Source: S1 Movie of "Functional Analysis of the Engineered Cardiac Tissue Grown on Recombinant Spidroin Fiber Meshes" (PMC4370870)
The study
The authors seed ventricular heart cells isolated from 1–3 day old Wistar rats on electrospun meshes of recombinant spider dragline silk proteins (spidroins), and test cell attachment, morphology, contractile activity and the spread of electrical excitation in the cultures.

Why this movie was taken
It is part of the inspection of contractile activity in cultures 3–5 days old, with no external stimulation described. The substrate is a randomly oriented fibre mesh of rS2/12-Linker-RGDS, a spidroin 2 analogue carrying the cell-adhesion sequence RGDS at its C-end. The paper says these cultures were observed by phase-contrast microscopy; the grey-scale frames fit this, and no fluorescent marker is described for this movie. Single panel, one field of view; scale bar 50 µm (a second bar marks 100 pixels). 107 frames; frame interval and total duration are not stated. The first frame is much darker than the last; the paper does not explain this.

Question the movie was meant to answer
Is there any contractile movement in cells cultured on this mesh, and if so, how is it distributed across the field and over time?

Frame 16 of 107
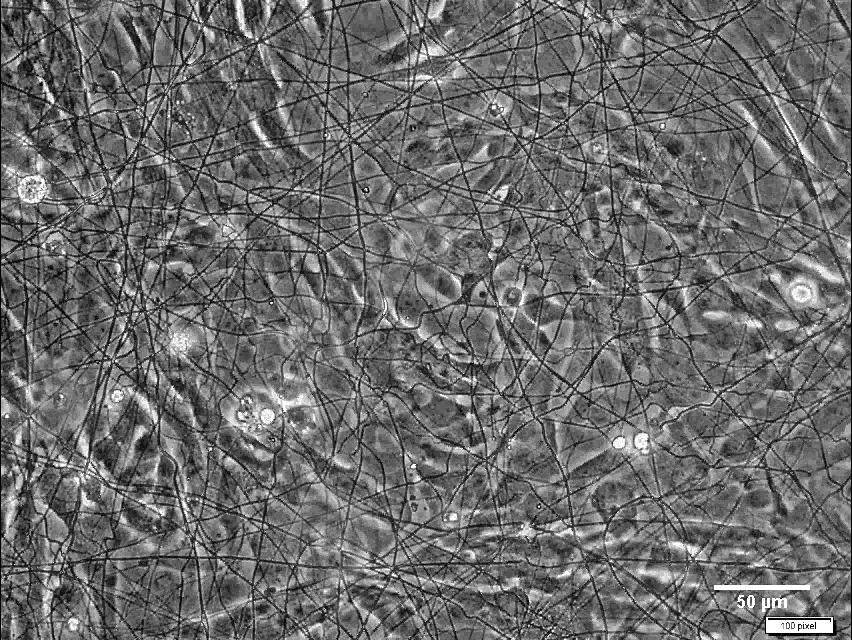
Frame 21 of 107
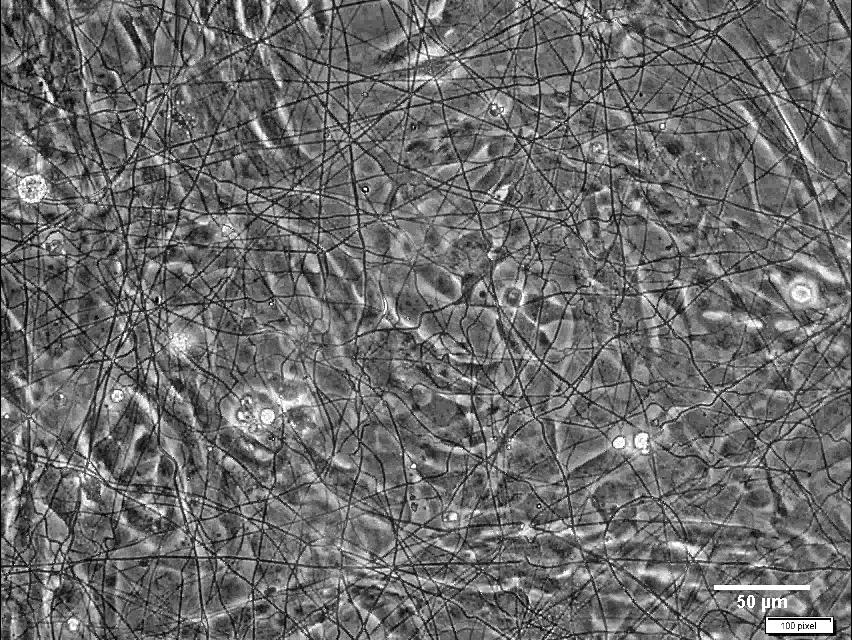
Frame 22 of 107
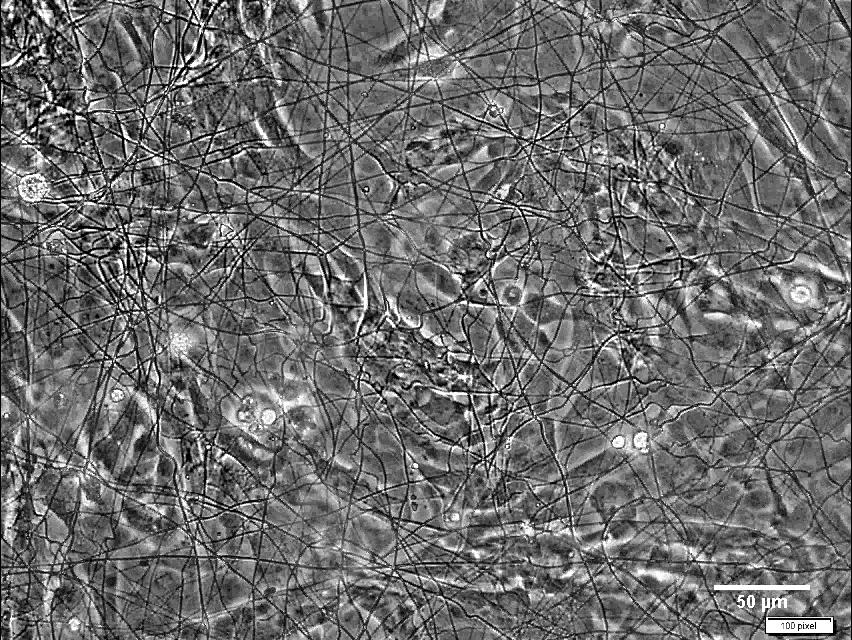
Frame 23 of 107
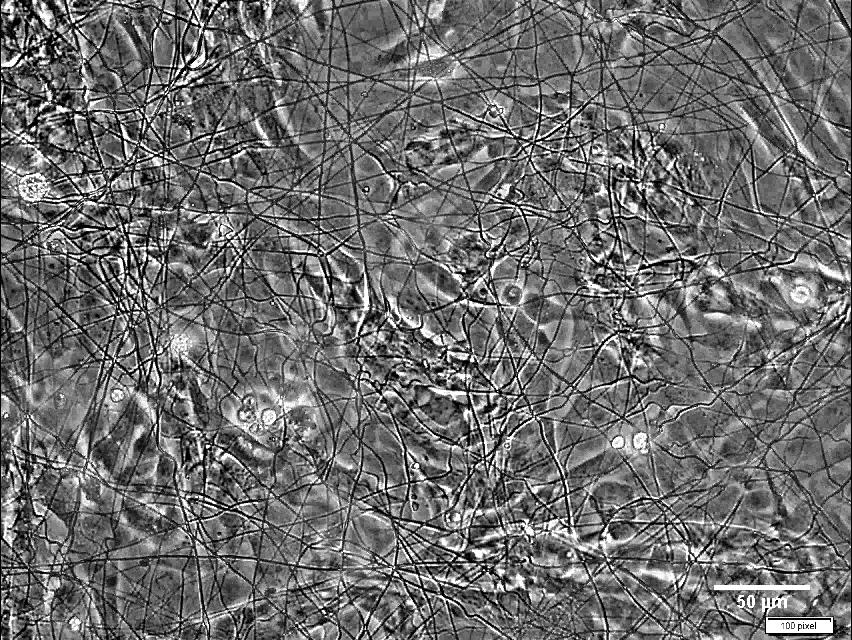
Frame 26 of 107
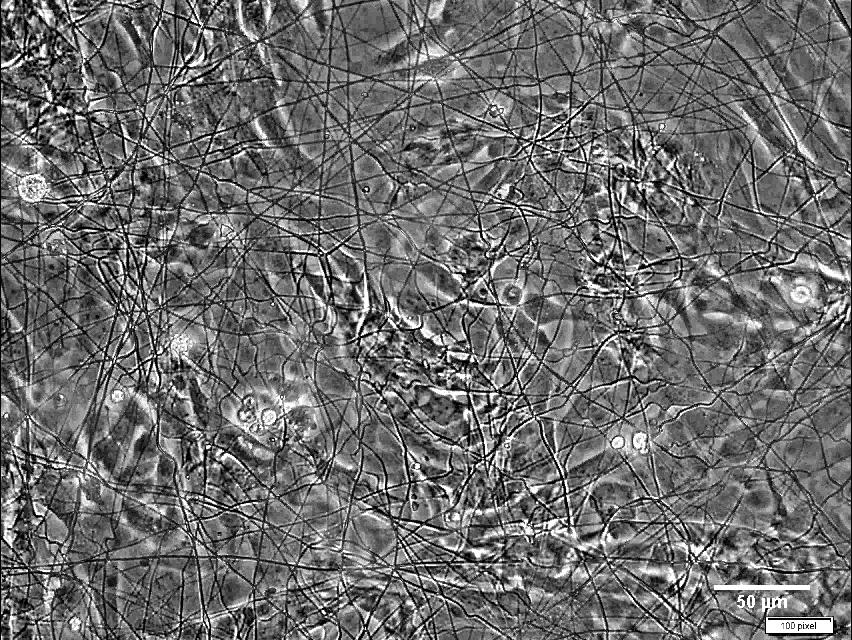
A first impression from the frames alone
Each local site twitches about once per beat cycle, several at a repeatable delay after the shared beat. Frames: shared beats start near frames 21, 58 and 97. Approximate local twitch onsets or centres from the notes are: first cell above the centre 6, 40, 82; its neighbour 10, 47, 87; left band 9, 51, 88; right band 3, 39, 72; upper-left cell 3, 30, 78. Each site gives one noted main twitch per resting window. Delays after the two beats with a known onset are about 30 and 30 frames (left band), 26 and 29 (second cell), 19 and 24 (first cell), 18 and 14 (right band). The upper-left cell is the exception, at 9 and 20. The earlier notes treated these twitches as scattered events with varying lead times before the next beat; timing them from the previous beat shows more order. Established: a triggered beat resets calcium release, and stores must refill and release channels recover before spontaneous release becomes likely. Inference: the shared beat may reset each site's own clock, with a site-specific delay. Only two full delays per site exist.

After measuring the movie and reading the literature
Heart cells twitch on their own between beats
Between the shared beats of a sheet of newborn-rat heart cells, the same small spots twitch again and again, but only 4 of 10 spots did so at nearly the same delay after both measurable beats, so a private timer restarted by each beat is not shown.

The claim that each beat restarts a private clock in each spot did not pass its test. Of ten sites with a main twitch in both complete cycles, four repeat their delay within three frames and four differ by 11-18. Overall agreement is no better than when sites are shuffled (6.7 against 8.3 frames, p=0.18). Lead time to the next beat is exactly as consistent, because the two cycles last 37 and 39 frames. Many cycles, varied pacing and pauses are needed and are absent.

What is seen is simpler and solid. The sheet contracts together at frames 21, 58 and 97. Between those beats small patches move by themselves, mostly for 3-5 frames, and they return to the same places: patches found in one rest period recur in another in 39 of 54 comparisons, with five to eight of each seven to eleven recurring where about one is expected by chance. There is no drift and no repeated frame. The first reader's times for the five sites are right to about two frames.

'Once per cycle' is too strong. Only 4 of 13 non-overlapping boxes show exactly one twitch in all three rest periods; the lower-right band has several, and two far sites show none above threshold in the first. At least five active sites were missed.

There is a hint of order. The first and third rest periods look like one pattern shifted by 77.5 frames (p about 0.01 with eight sites, 0.03 with the five outside the band), but this was noticed afterwards, and the second and third periods do not match (p=0.14). One cell above the centre precedes its neighbour by 5-7 frames in three of three periods, which suggests local spread or one slow wave.

The paper's second movie shows the same kind of recurring twitches (18 of 21 comparisons), with 4 of 14 sites firing twice per rest period. It holds one full cycle, so it cannot test delays.

The likely cause, not measured here, is spontaneous calcium release in single cells after recovery from the beat. The quiet time after each beat is partly hidden by relaxation.

The source paper calls both movies synchronous and plots only the second, in large boxes; its stained-cell and mapping figures do not show these twitches. The nearest paper opened, on rat trabeculae, already describes spontaneous contractions after a refractory period, up to three per cycle. A closer intact-heart paper could not be read. This is an unreported but ordinary example; the reset clock remains a hypothesis.

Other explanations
(1) Random release with site-dependent rates after a refractory period: not excluded (delay p=0.18, ten sites); post hoc order in w0-w2 argues against; about 30%. (2) Free-running local oscillators: fixed periods are against the unequal intervals (28/48, 34/42, 30/49 frames), noisy ones remain; about 15%. (3) Twitches tied to the next beat: lead scatter equals delay scatter in S1 (6.7 and 6.7), so undecided there; in S2 first-event leads change by 6-17 frames, shortening in 8 of 11 sites and lengthening in 3, which is against a fixed lead; about 10%. (4) Spread between neighbours: C1 to C2 5, 7, 5 frames (3 of 3) fits; upper-left to its neighbour 5, 1, 8 fits poorly. Whether C1 and C2 are two cells or one is unresolved; compatible with the best explanation. (5) Drift, focus, compression or passive pull from outside the field: drift 0.0 px and local recurrence are against; passive stretch of some sites by a neighbour is not excluded; under 5% as the whole account.

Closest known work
PMC6062622 (opened by passages), the nearest: rat trabeculae with isoproterenol and caffeine. Same: spontaneous contractions and calcium waves between beats after a refractory period, up to three per cycle at preferred latencies (310, 578, 702 ms), initially not simultaneous between myocytes. Differs: adult tissue, drugs, pacing, calcium measured. Left as new: only the setting (undrugged neonatal sheet on spidroin fibres) and the return of the same places over three rest periods; I saw no per-cell latency followed across cycles in the passages read. PMC8269190 (opened by passages): mouse heart slices, latency of release after pacing stops and facilitation of neighbours; differs in mutant and adrenergic context. PMC2967435 (Wasserstrom 2010; a check, not available, unread; title from a reference list): release timing and store load in intact rat heart; may already contain the per-cell result. PMC4452796 (title and opening only): rhythm instability of neonatal rat monolayers by substrate.

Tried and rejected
Event counts against time-shuffled blocks were uninformative: shuffled data gave averages of 10-21 events, real 10-18. Cluster size against time-shuffle gave 67, 37 and 1014 in S1, so in the third window it did not separate the data, because the frame 88-92 event covers so many blocks. Quiet-block surrogates are partly circular. Relocation test replaced these. Clusters at frames 30 and 67 and far-right peaks at 31 and 68 are mostly relaxation and not counted; this also means true early twitches could be missed, and the upper-left event at 31 sits close to that edge. Mid-site onset of 30 in a check is the relaxation tail (peak 36). My first delay test left out far-left and far-right; adding them weakened it from p=0.10 to 0.18. S2 first-event shift between windows: p=0.087, rho 0.45, not significant. Peak choice is ambiguous for the left cell (10 or 20) and the band. Site boxes were drawn from the activity maps, so per-site counts favour active places.

